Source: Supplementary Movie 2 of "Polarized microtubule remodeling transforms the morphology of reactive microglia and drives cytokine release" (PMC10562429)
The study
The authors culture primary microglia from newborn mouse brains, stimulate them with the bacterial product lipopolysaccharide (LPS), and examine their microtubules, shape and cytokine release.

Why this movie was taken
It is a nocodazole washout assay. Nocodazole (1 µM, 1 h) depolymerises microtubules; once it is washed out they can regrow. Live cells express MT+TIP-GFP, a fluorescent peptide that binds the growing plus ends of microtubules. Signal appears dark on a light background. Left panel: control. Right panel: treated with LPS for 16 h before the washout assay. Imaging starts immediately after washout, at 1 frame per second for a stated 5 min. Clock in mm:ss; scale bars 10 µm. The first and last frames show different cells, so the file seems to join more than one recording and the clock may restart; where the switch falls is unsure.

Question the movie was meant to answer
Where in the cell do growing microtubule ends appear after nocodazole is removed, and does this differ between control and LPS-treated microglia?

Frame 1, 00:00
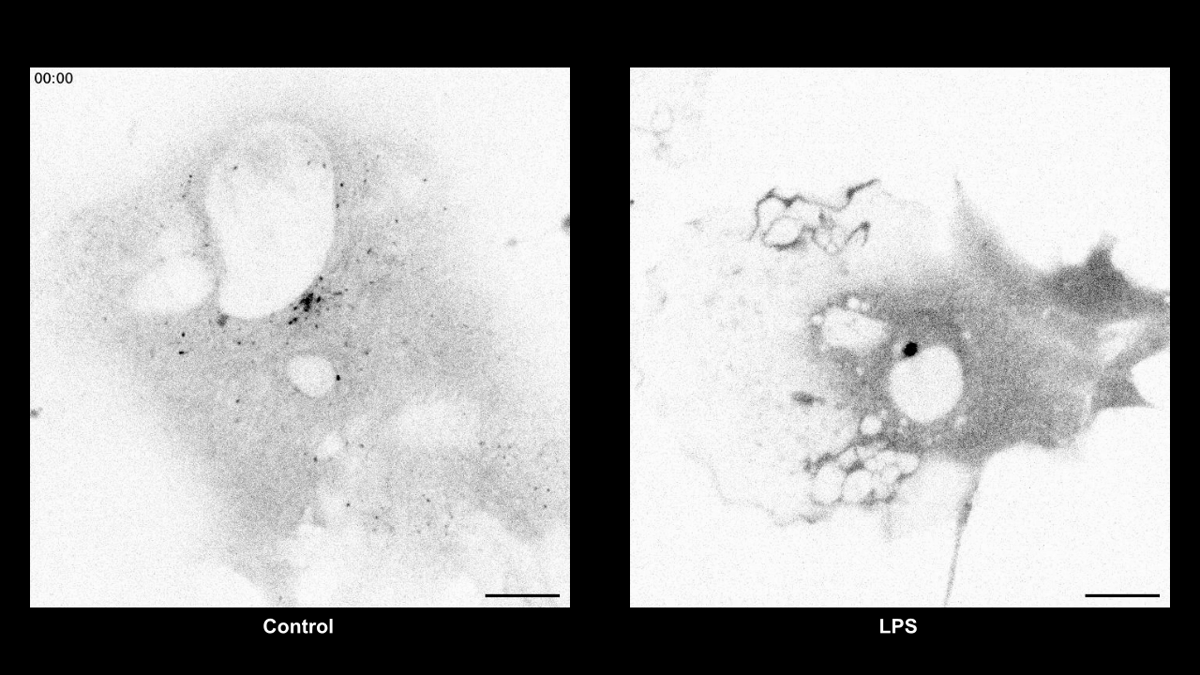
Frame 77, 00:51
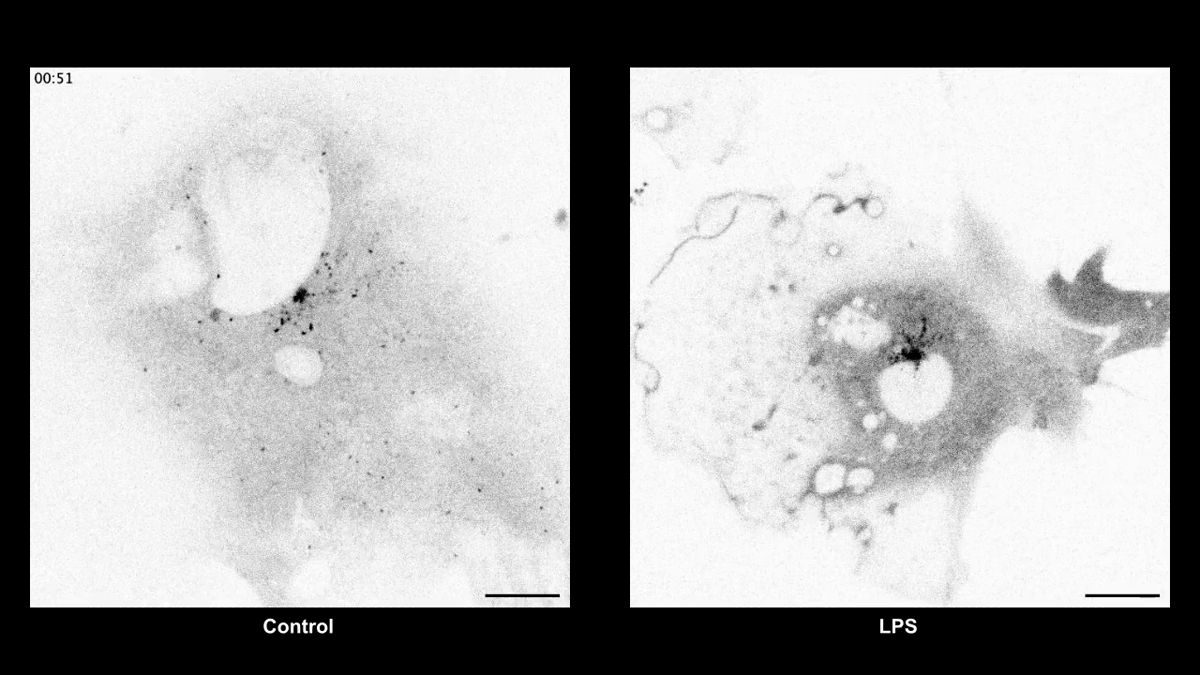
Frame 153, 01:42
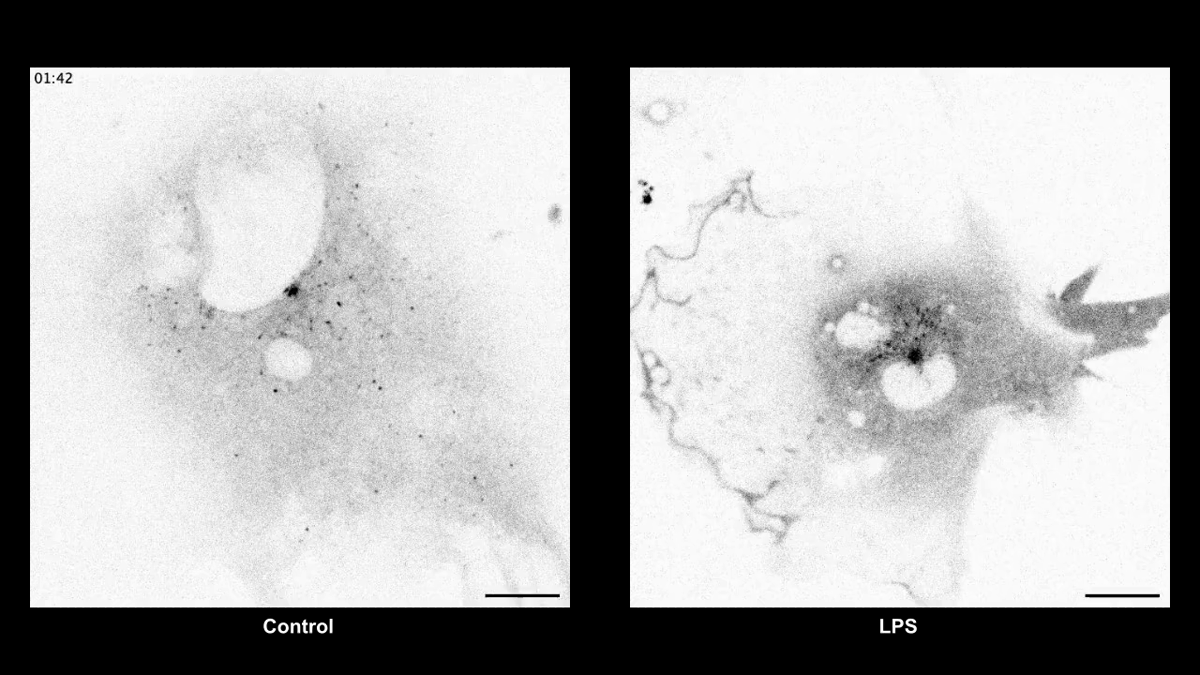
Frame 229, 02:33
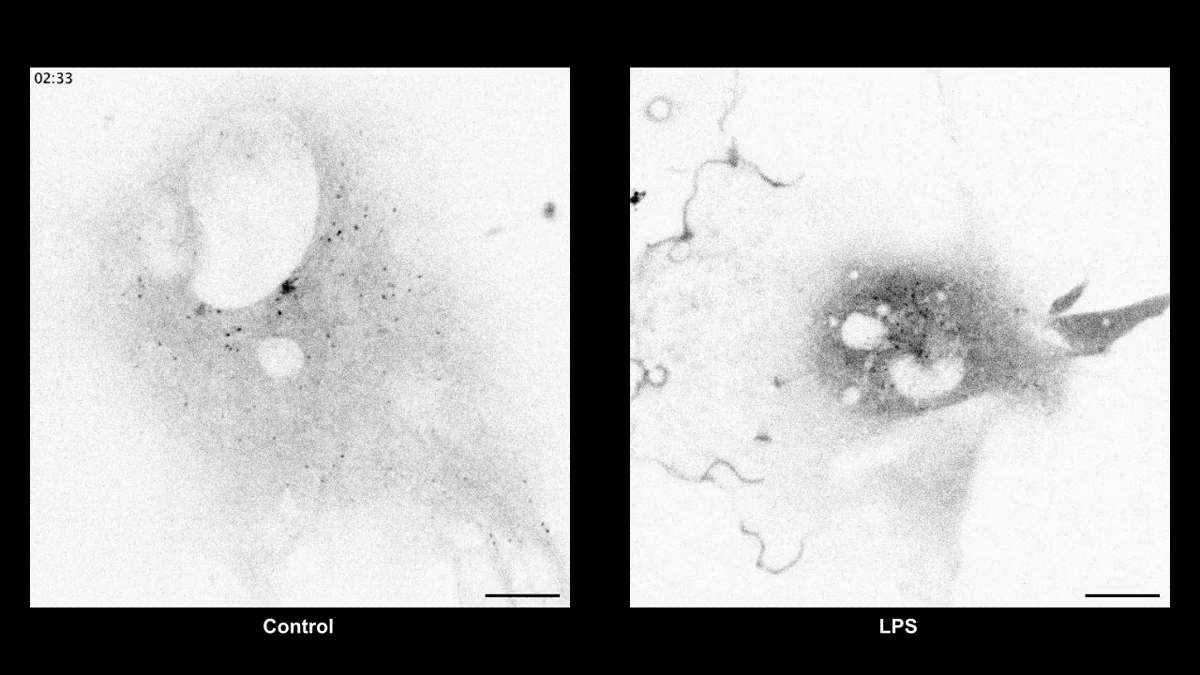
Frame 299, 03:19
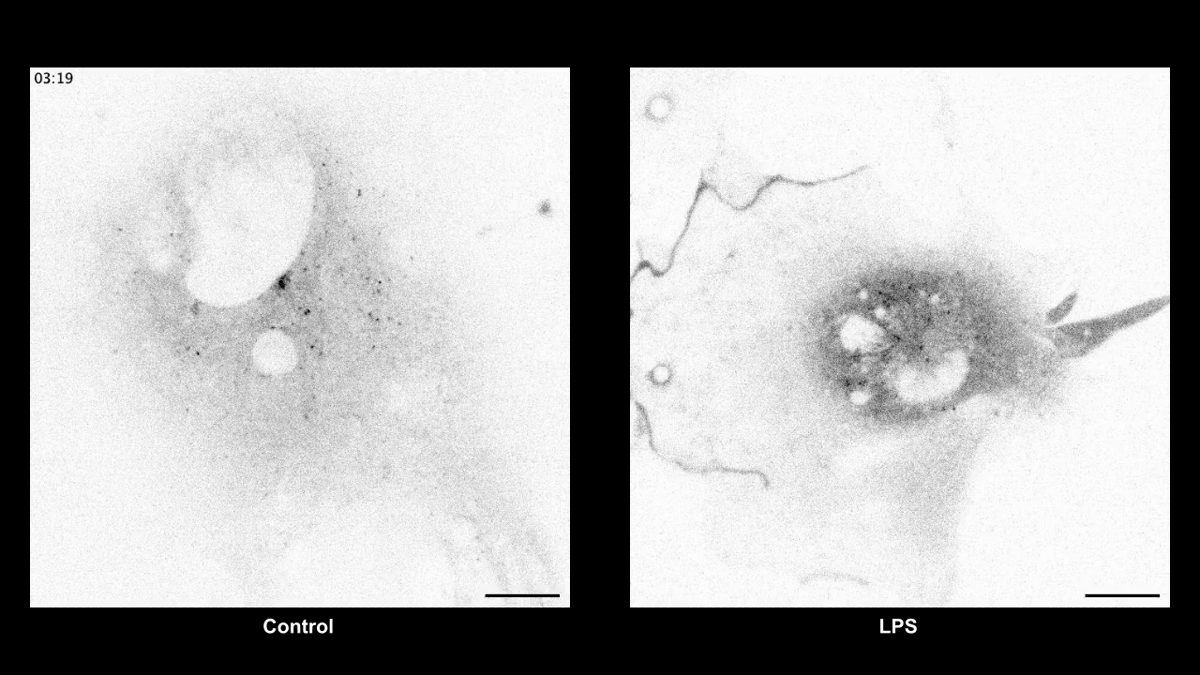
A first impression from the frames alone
LPS cells regrow microtubules mainly as one aster; controls fire scattered ends and build no dense aster. Seen: in both LPS cells one compact focus sprouts spikes and becomes an aster. The first control keeps a focus that emits some ends but also has puncta far away from the first frame; the second loses its focus by about 00:26 while puncta appear throughout the cytoplasm. Inference: inflammatory signalling probably biases template activity toward the centrosome and away from dispersed sites, instead of switching a silent centrosome on, because both controls begin with a focus. Only two cells per condition, and there is no centrosome or Golgi marker.

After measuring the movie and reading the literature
Activated microglia regrow microtubules from one central point
After a microtubule-dissolving drug is washed out, the two filmed inflamed microglia regrow microtubules almost only around one central point, while the two resting cells also show growing ends scattered through the cell, as the source paper already reports.

This movie cannot show where microtubules begin. It has two cells per condition and no centrosome or Golgi marker, and control 1 already carries all its growing ends in the first frame. What can be seen is where ends are during the next 3:19.

In 2 of 2 LPS cells a compact spot beside the nucleus becomes an aster and the rest of the cytoplasm stays nearly empty. In 2 of 2 controls ends are scattered widely. Projections made without the detector show the same. Beyond 10 µm from the focus, with false detections in the same zone subtracted, control 1 has 3.2-3.4 ends per 100 µm², control 2 has 0.25 rising to 0.9, and the LPS cells never exceed 0.10.

Several measurements limit this. In the first 10 seconds control 2 and LPS 2 nearly overlap. Planted spots as faint as control 2's ends are found in only 18-29% of trials in the far zone of LPS cells, so the margin over control 2 is thin, while the margin over control 1 is large. A second, intensity-based measure failed to separate the groups far from the focus, probably because it responds to uneven cytoplasm.

The statement that controls build no dense aster holds in one of two. Control 2's small focus opens up and disappears by about 0:22-0:36, possibly with a focus shift. Control 1 keeps a strong focus, and ends leave it outward in 12 of 17 tracks within 5 µm and 10 of 12 at 5-10 µm. Farther out directions do not differ from chance, 9 of 21. It has a radial source plus dispersed ends.

A bias of growth toward the centrosome, and not the switching on of a silent one, is consistent with a starting focus in both controls, but untested here. I also checked whether LPS merely removes distant ends without strengthening the centre. Near-focus signal in LPS cells lies between the two controls, so the movie cannot say, and Fig. 4i goes against it. I withdraw that suggestion from my first report.

The source paper already reports the finding in its text, citing this movie, and counts it in fixed cells with markers: asters in both conditions, more centrosomal tubulin with LPS, fewer free and Golgi-associated microtubules. Supplementary Fig. 3 adds the fall in Akap9 and γ-tubulin. A later review repeats the switch as established. A similar balance is known from Cep192 depletion in other cells. What remains is detail about four cells. The finding is real in outline, overstated for control 1, and not new.

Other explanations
1. Different stage of recovery. For: control 1 is flat from frame 1 (51, 53, 52 ends) while LPS 1 rises (4, 5, 10, 12); control 2 and LPS 2 nearly overlap in the first 10 s. Against: control 2 then becomes scattered and LPS 2 does not; LPS cells stay near zero far out for 3:19; the paper's fixed 1-min assay agrees. Main cause about 15%; probably exaggerates the contrast.
2. Surviving stubs in controls. For: far ends at frame 1. Against: no microtubules detected after nocodazole in the paper's fixed cells. Not testable in these cells; about 15% as a contributor.
3. Missed dim ends in LPS cells. For: 18-29% recovery of dim planted spots. Against: 78-83% for brighter ones, and a control 1-like density would have been obvious. Main cause about 10%.
4. Cell shape or focal plane. The vacuolated lamella of LPS 1 is left out of the mask; control 2 may shift in focus; LPS 2 brightness flickers (56-78). Possible modifiers, not excluded.

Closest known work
PMC10562429 (source; opened): same movie and same result, with fixed-cell counts and markers. Left over: per-frame counts, the sensitivity limits, and control 1's own radial source, which are details and not a new finding.
PMC13137944 (2026 review; opened, passages): describes the Golgi-to-centrosome switch in reactive microglia, citing Adrian 2023 and Rosito 2023. Rosito 2023 was not found in the searches and not read.
PMC4074188 (opened, passages): Cep192 loss raises non-centrosomal regrowth 2.6-fold in RPE1 cells, the same idea of a balance between sites; no microglia or LPS, cold instead of nocodazole.

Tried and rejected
Loose mask that counted membrane ruffles, replaced by a stricter one. Whole-cell false-positive counts, replaced by zone-matched ones. Far-zone intensity sum: failed to separate the groups, reported above. The claim that the LPS difference is carried only by loss of distant ends: withdrawn after a check. Focus tracker drifted in control 2, so its focus was held fixed. Track directions in LPS 1 (6 tracks), LPS 2 (7) and control 2 (12) too few to use; LPS 1's three central tracks were 1 outward, 2 inward. Growth speed, about 0.11 µm per video frame in all four cells, not interpreted.

